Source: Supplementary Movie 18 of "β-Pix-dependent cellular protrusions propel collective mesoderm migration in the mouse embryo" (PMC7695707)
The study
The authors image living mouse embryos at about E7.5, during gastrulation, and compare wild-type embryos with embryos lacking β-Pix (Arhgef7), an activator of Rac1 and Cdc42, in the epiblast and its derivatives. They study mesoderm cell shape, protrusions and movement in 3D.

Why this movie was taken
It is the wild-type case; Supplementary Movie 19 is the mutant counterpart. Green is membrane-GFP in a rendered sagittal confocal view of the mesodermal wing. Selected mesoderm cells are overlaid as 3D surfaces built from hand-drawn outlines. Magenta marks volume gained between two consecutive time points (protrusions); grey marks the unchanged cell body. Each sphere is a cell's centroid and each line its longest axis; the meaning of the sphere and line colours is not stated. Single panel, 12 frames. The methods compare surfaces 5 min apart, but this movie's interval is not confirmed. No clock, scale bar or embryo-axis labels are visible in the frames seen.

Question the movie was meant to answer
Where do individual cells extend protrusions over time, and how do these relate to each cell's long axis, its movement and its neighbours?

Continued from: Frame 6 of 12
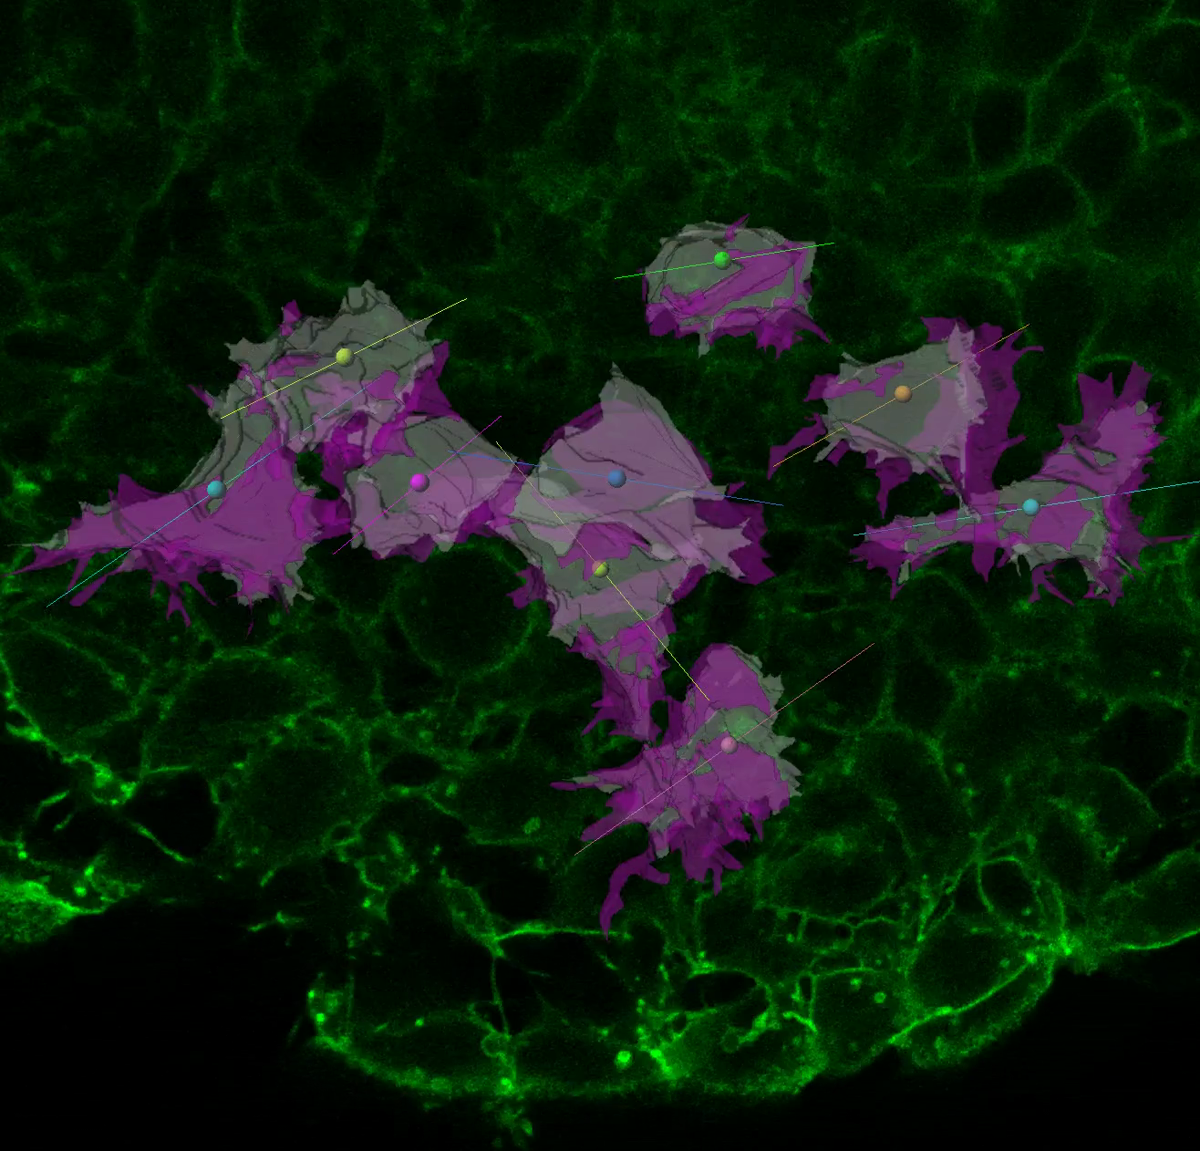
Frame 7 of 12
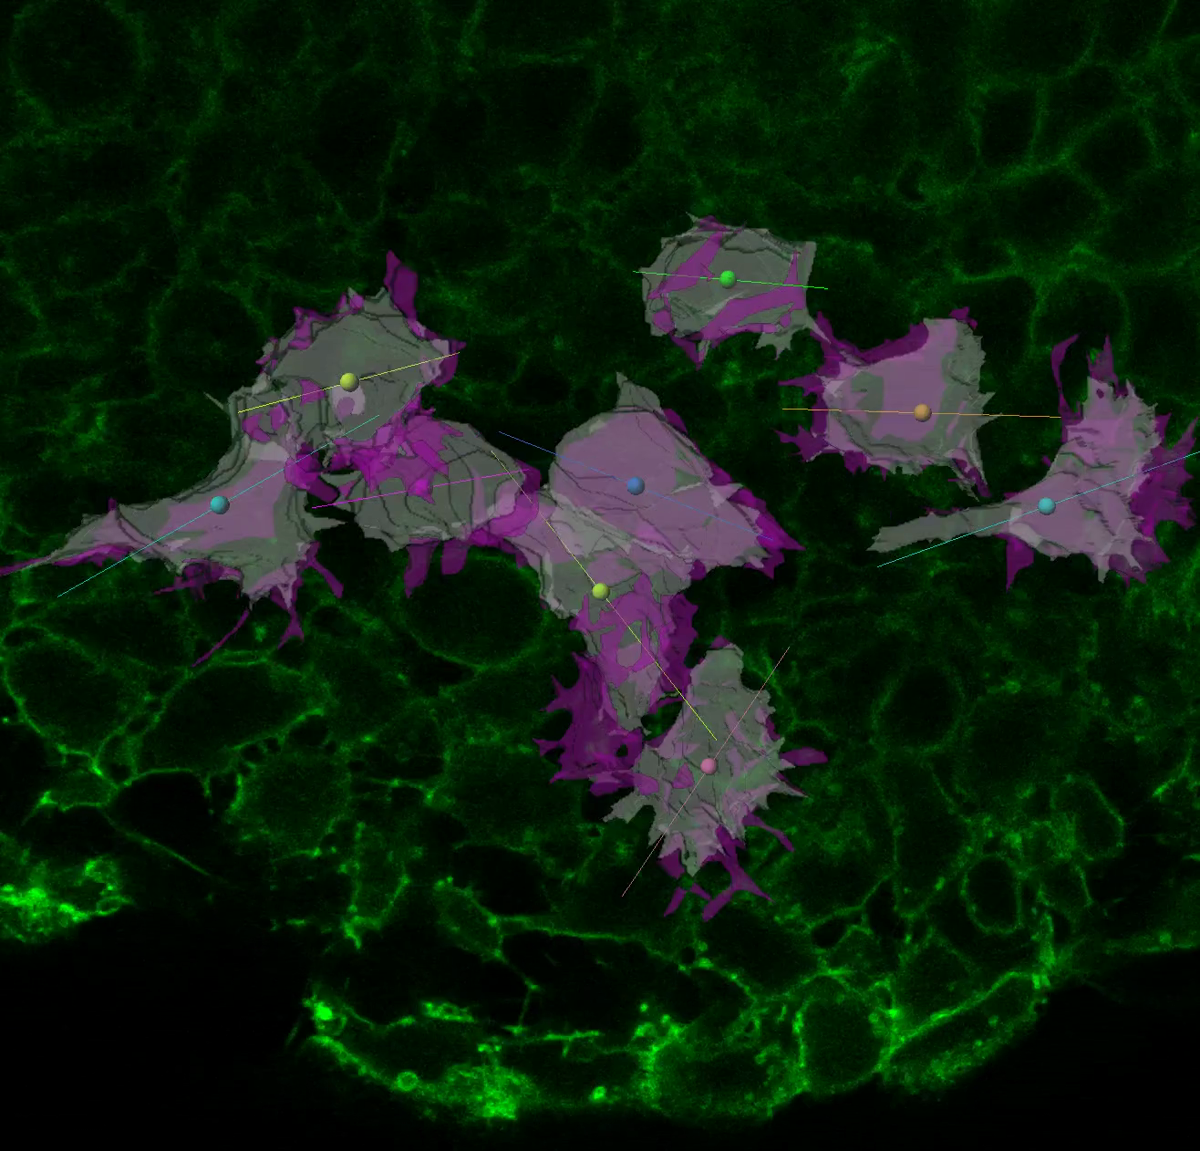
The leading mesoderm cells consolidate earlier protrusions while starting new, fine ones. The cell nearest the outer layer is now mostly unchanged body: its long curved process is withdrawn, thin branched ones probe the same front, and its centroid advances as its axis steepens toward that layer. The far end cell similarly keeps its broad, filled-in front and main prong, and adds filaments toward the outer layer.

The lower central cell widens its stalk into body and spreads a perforated lobe along the other side of it, whose edge meets or overlaps the cell ahead. That neighbour has not stopped it protruding, so it may be steering around it, though contact remains unproven.

The right-hand pair no longer lags. One cell keeps much of its broad flank process as body, narrowing it at the tip, and its centroid shifts to that side by about 3 µm, while new gain appears opposite. The other keeps its narrow process toward the cluster, yet moves toward its broad opposite end, so persistence alone does not make a process the front.

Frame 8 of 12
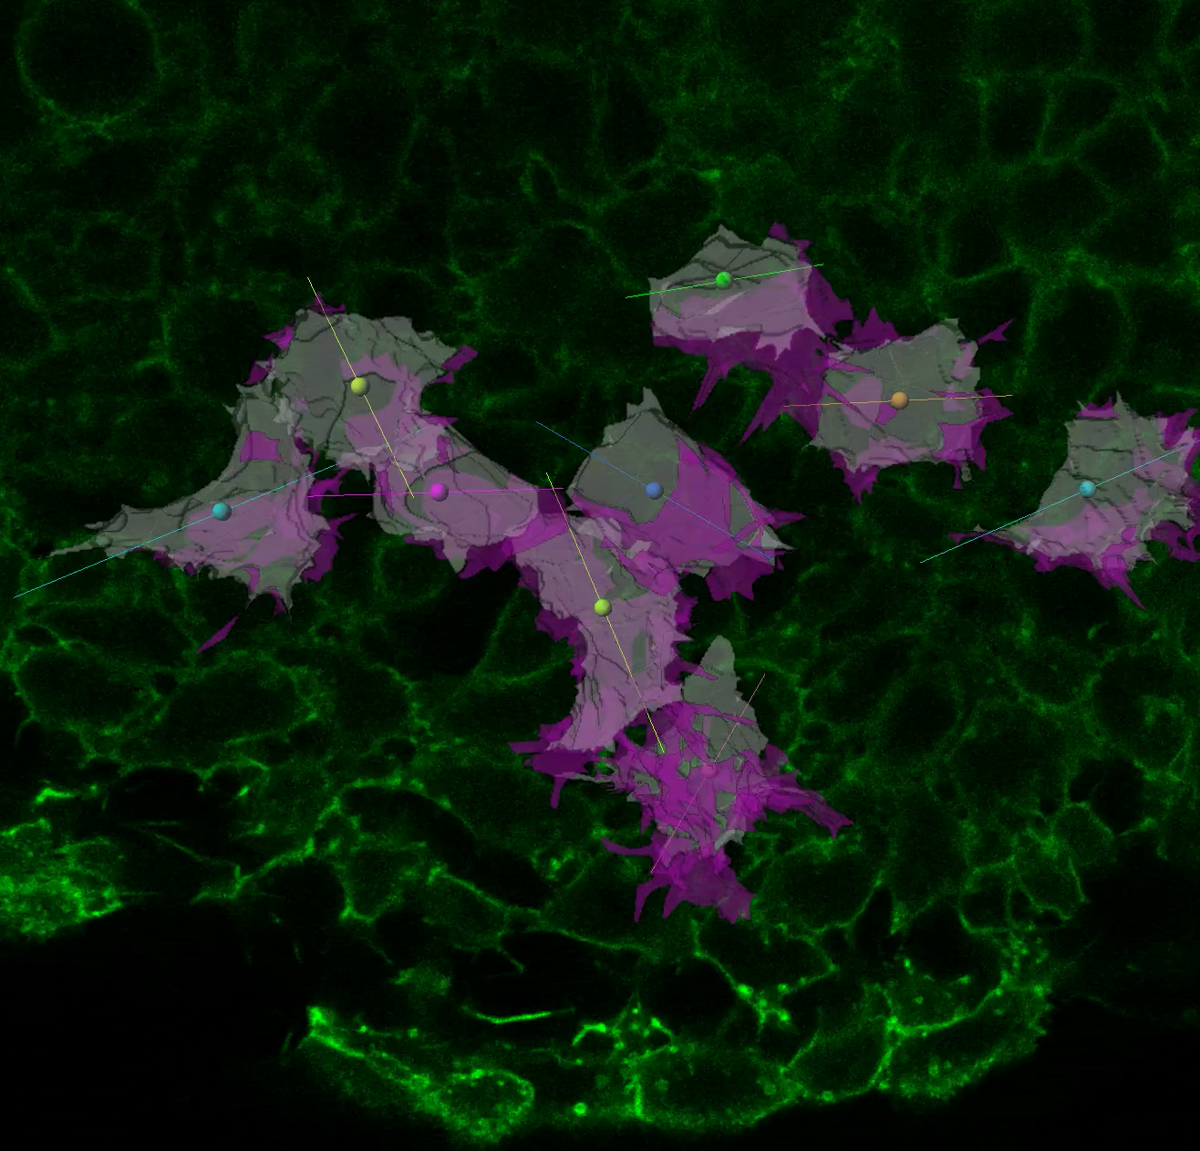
The mesoderm cells are in different phases of protruding and consolidating. The lower central cell consolidates: its stalk and perforated lobe fill into one broad body, its axis steepens along them, and fresh short processes form at the tip. The upper cell beside the far end one swings its axis toward its central neighbour. In the companion reconstruction much of the gain that bridged these two belongs to that central neighbour, which briefly reached toward the far end cell, so the upper cell's turn need not reflect its own protrusion.

Two quieter cells restart. The uppermost, whose centroid has just stayed almost still, pushes a broad, spiked front toward the outer layer and its neighbour. The cell nearest the outer layer gains volume over its front and exposed face but keeps its tapered rear, so new actin growth probably outpaces rear retraction.

In the right-hand pair, one cell moves about 5 µm away from the cluster and shortens its narrow process, supporting that process as a trailing tail. The other shifts about 3 µm toward the cluster, so the pair separates, and shared drift cannot explain both movements.

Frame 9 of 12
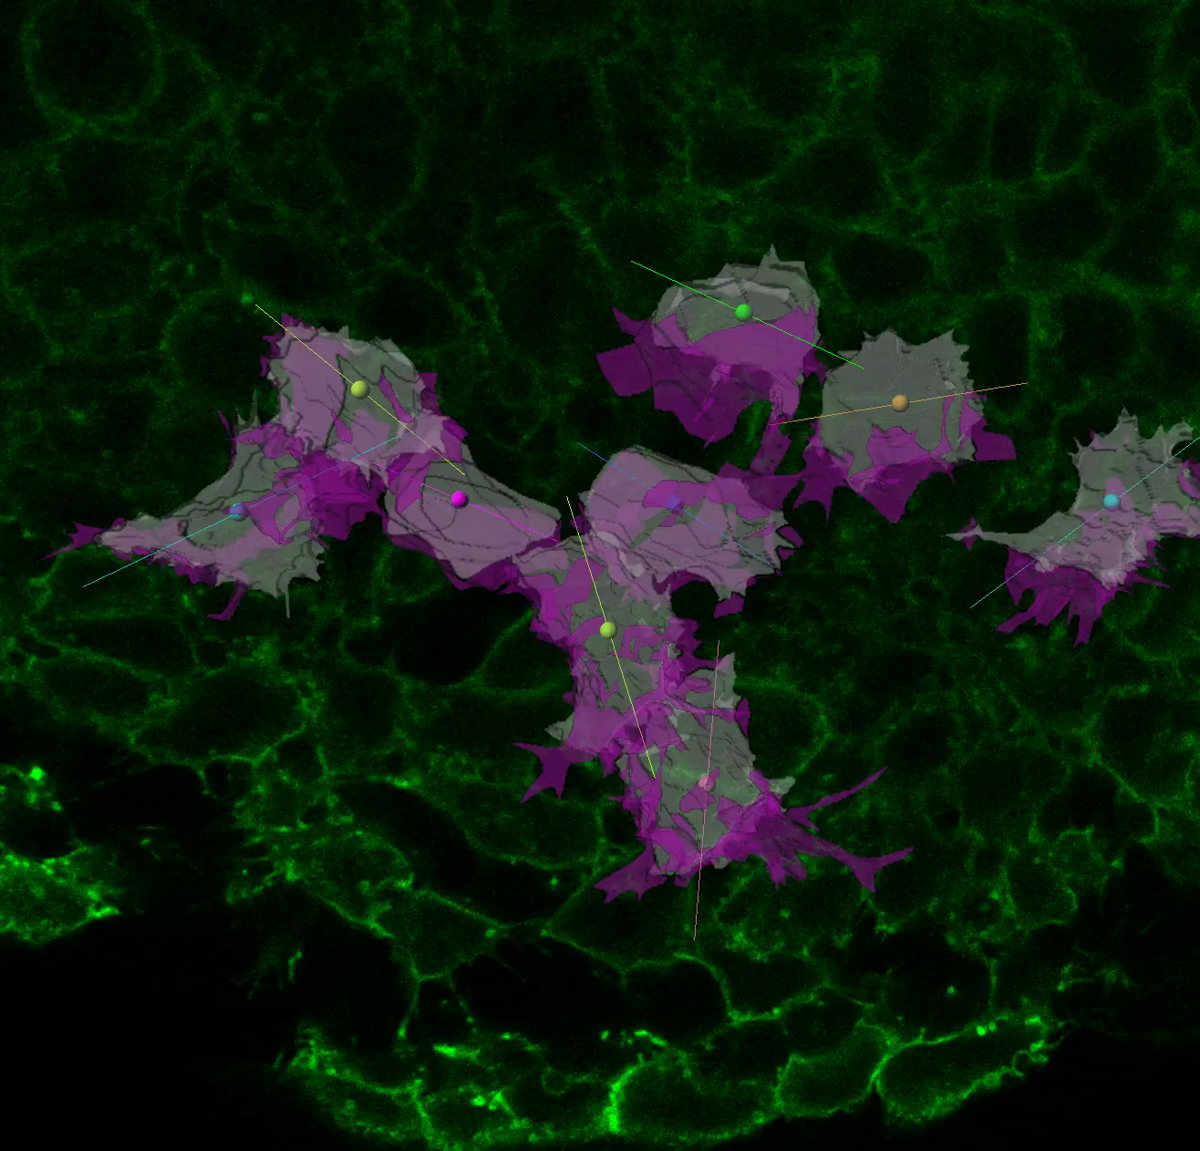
The uppermost mesoderm cell turns its restart into travel: over the interval in which its spiked front formed, it makes the largest advance, about 4 µm, and it now spreads a wider sheet toward the outer layer. Its pause was followed by protrusion and movement together, rather than by a protrusion that waited for the body. The far-right cell of the right-hand pair has already swung its axis toward the outer layer and now fans out on that side, while its narrow process toward the cluster holds as the body moves off, again a trailing tail. Its partner stays put but starts a similar lobe.

The cell nearest the outer layer does not consolidate its large gain. Its foremost lobes retract, its centroid hardly moves, and forked processes extend sideways instead, probably because the front failed to gain traction or met resistance. The lower central cell advances and overlaps it more.

New volume appears beneath the upper cell, probably from the far end cell, whose centroid shifts that way and away from its long prong. A long-lived process need not remain the front.

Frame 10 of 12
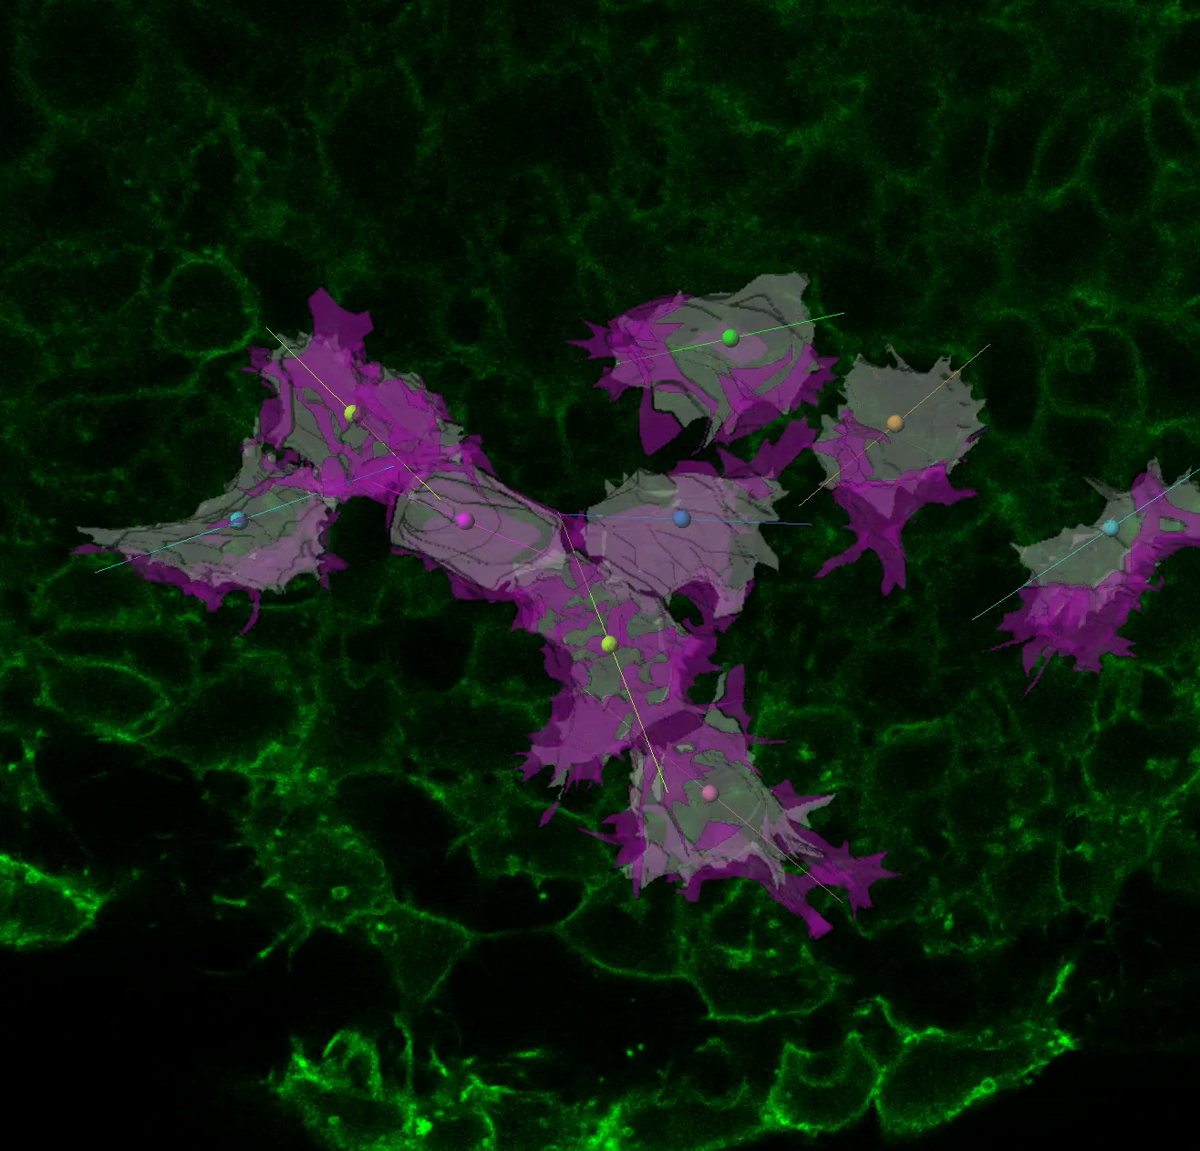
The mesoderm cells resolve several trial protrusions by retracting some and strengthening others. The far-right cell gives the clearest case: its narrow process toward the cluster disappears as its centroid advances toward its thickening, spiked fan, supporting that process as a trailing tail. Its partner, which had stayed put, swings its axis and begins to advance as its lobe forms, then extends the lobe into a forked stalk.

The cell nearest the outer layer swings its axis sharply toward its sideways processes, one lost and another now broader, but its centroid barely moves; polarity can turn before the body travels. The uppermost cell's wide sheet is partly withdrawn, and new gain on its flank matches its turned axis.

The lobe beneath the upper cell is lost while the far end cell keeps its prong. The upper cell sprouts a process backward while advancing. A central cell holds a process pointing back toward the uppermost cell, begun in the previous frame. The outer layer also shifts 1–2 µm toward the outside, so the smaller advances may be drift.

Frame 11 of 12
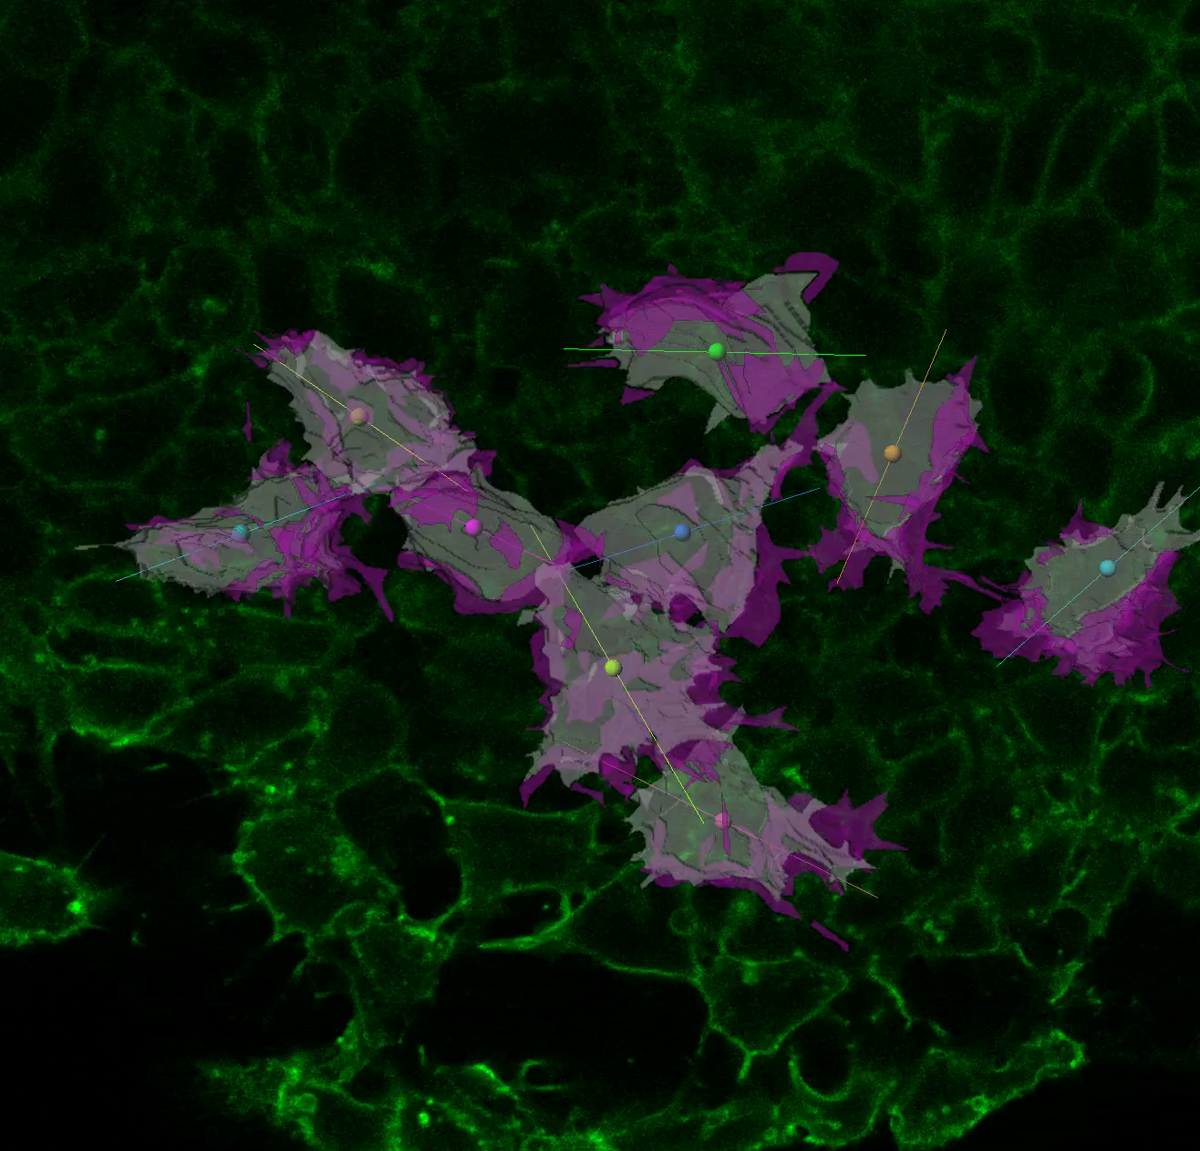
The mesoderm cells turn several recent trial protrusions into movement. The far-right cell makes the largest advance, about 5 µm, its body occupying part of the earlier fan while a broad, many-lobed front renews itself, with the tail already gone. Its partner elongates along its forked stalk: the axis steepens and the centroid advances as the stalk grows, and a new thin process reaches toward the far-right cell's front. The separated pair may touch again, though contact is unproven, and in the companion reconstruction another mesoderm cell, not drawn here, reaches into the same gap.

The cell nearest the outer layer now travels partly along the axis it turned earlier, supporting the idea that polarity can turn before the body moves. The lower central cell advances as its protrusions fill in. These four outpace the outer layer's small shift; the others do not clearly do so.

A central cell keeps its process pointing back toward the uppermost cell and swings its axis that way without following it. The far end cell's prong thins to a filament as spiked processes reappear on the opposite side, so its front is still unsettled.

